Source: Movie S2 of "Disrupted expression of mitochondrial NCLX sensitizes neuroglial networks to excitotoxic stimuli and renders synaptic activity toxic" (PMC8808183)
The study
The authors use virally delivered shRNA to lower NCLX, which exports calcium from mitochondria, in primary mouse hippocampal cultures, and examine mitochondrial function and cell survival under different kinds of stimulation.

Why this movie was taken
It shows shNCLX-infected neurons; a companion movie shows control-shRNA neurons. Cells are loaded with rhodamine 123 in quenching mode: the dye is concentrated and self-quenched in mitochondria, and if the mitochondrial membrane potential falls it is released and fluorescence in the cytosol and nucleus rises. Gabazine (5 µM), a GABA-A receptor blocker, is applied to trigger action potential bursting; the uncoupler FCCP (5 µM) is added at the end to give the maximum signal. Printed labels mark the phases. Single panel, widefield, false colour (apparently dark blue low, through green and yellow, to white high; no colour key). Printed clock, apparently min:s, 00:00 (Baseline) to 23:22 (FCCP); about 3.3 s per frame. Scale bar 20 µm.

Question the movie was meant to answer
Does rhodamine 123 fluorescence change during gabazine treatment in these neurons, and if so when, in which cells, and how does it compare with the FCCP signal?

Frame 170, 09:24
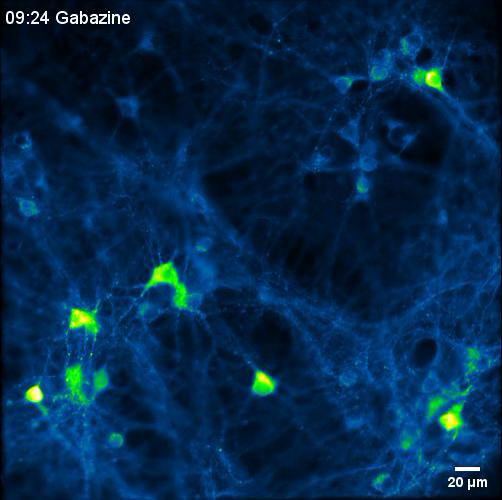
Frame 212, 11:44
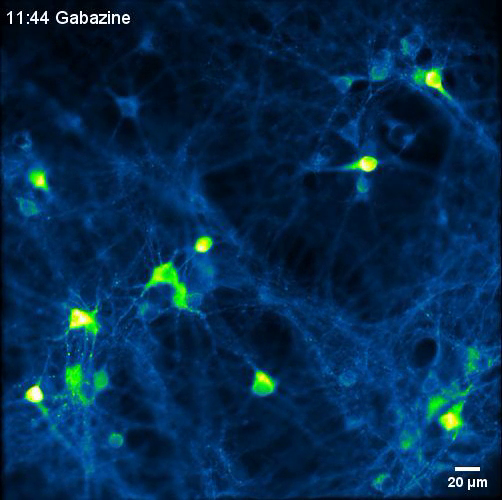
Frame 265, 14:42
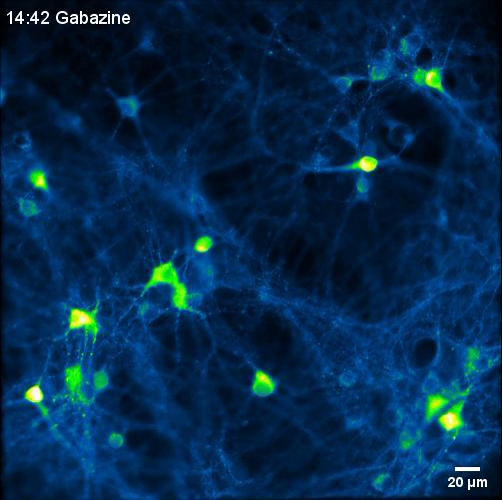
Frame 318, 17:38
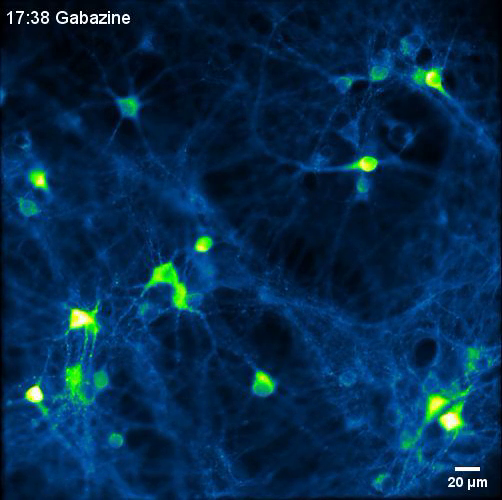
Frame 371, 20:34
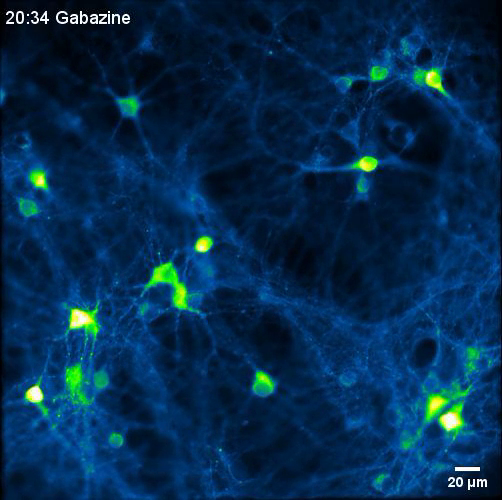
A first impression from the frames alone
One short neurite segment brightens repeatedly without an obvious somatic event. A streak beside the void is absent or faint at 10:00, clear at 10:40-11:22, weaker by about 14:02, visible again at 14:42, and bright again at 20:02-20:34. A thin line just above it, possibly the same process, appears at 08:00 and around 20:34. Surrounding mesh changes much less. Under FCCP this region becomes a branched process reaching a soma at the edge of the dense cluster that had stayed comparatively dim. The notes do not mention it. Local reversible loss of mitochondrial potential in one dendritic segment or branch point is a plausible reading. Moving mitochondria, local swelling or small focus shifts could also do it.

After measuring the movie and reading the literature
A short cell branch brightens three times alone
In one culture with reduced NCLX, a stretch of cell process about 30 micrometres long lit up abruptly three times and faded each time, as if its mitochondria briefly lost their charge, while the two nearest cell bodies showed no matching jump; the cause was not tested.

What cannot be tested comes first. These files hold no calcium signal, no second potential dye, no Ru360 movie and no light control, so the cause is open. There is one movie per condition.

Rhodamine 123 in quenching mode brightens the cytosol when mitochondria lose potential. The streak the first reader saw is real. About 30 um of a process steps up at frames 192, 261 and 353, 3 of 3 within 1-3 frames, and falls to half in 17-43 s. The stem's steps are 15-25 times its own noise; the two nearest cell bodies stay under 3. There is no matching jump in focus or position, and the footprint is the same each time.

Some measurements go the other way. The second event is less isolated: nearby mesh and the oblique neurite rise about 3 SD, and the surrounding ring gains nearly as much in total as the streak. Slow sharpness loss correlates with the slow rise of the streak, so that part may be optical. Onsets are not locked to other local events.

The segment is not unique. Of 38 strong elongated events in this movie, 24, at 13 sites, had little overlap with a cell body and no step in the two nearest; 6 sites repeated. The other 14 overlap or accompany a cell body. Somata already at the top of the scale cannot show a step, so soma independence is weaker near them. In the control movie, elongated events number 3 against 58, or 2 against 38 when scaled to local brightness, and no site has three. A third-size copy of the streak was always detected there.

The best reading is a brief, partial, reversible depolarisation along one stretch of process, with dye released and taken back up. That is inference. The main rival is light or dye stress: hippocampal neurons with micromolar TMRM show slow, unsynchronised oscillations in somata and neurites, even in FCCP. The quiet control and the reported Ru360 protection lean against it without excluding it. The process could belong to a neuron or a glial cell.

The paper measures nuclei only. Fig 6E plots reversible nuclear transients in shNCLX cells, and Fig 3 shows nuclear responses to NMDA; neither shows a process. Single-mitochondrion transients are known in dendrites and astrocytes. What is left is the length, the repetition and the setting: a new case of a known kind. Process ROIs in the authors' Ru360 recordings would be the direct test.

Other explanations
1. Light or dye stress, including movement of dye between non-mitochondrial quenched pools as described for TMRM: about 18% as main cause. For: slow, unsynchronised, local to soma or neurite there; here events grow more frequent with time. Against: few in S1 over the same duration, and the paper's Ru360 result; neither excludes light as a co-trigger.
2. Whole-cell event of an unmeasured soma, or spill from one out of plane: about 7%. Nearby somata show no step, but ownership is unresolved.
3. Local swelling or shape change: about 4%. No visible width change; a fast 20-40% rise is hard to get by swelling.
4. Moving mitochondria: about 3%. Same footprint three times and no summed loss around it; one pixel loss at 353 noted.
5. Focus, drift or display: about 3%. No step at onsets; may contribute to the slow baseline rise, where sharpness and signal correlate.

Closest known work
Nearest: PMC3587568 (opened). Cultured hippocampal neurons with micromolar TMRM: reversible, unsynchronised local oscillations in a soma or neurite, and waves. Same: quenched dye, can be neurite-limited, repeating. Differs: no NCLX knockdown or gabazine, hours after loading, waves 0.7 um/s, persists in FCCP and is attributed partly to non-mitochondrial pools.
PMC5484698 (opened): dendritic mitoflashes with reversible TMRE loss, tens of seconds, raised after chemical LTP; single organelles.
PMC3228761 (opened): spontaneous transients with depolarisation in single astrocyte mitochondria, mean 71 s; cites Buckman and Reynolds 2001 for neurons (not opened).
PMC2724101 (opened): PINK1 loss impairs mitochondrial Na/Ca exchange; calcium stimuli then depolarise mitochondria by Rh123; per cell, not per process.
PMC6083050 (opened): review of dendritic mitochondrial calcium overload, with impaired NCLX efflux in PINK1 loss.
Left as new: repeated steps over about 30 um of one process, without a step in nearby somata, in an shNCLX culture under gabazine.

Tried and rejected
Focus or drift as cause of the onsets, with the caveat that slow sharpness and slow signal correlate. Duplicate frames, saturation. Moving object. Direction of spread: at 353 four of five sampled points reach about half in the same frame and one lags, so no direction is resolvable. Synchrony with other local events: not above chance. Uniqueness of this segment: rejected, 13 sites. FCCP-fraction values: not attempted, the colour table is not given.

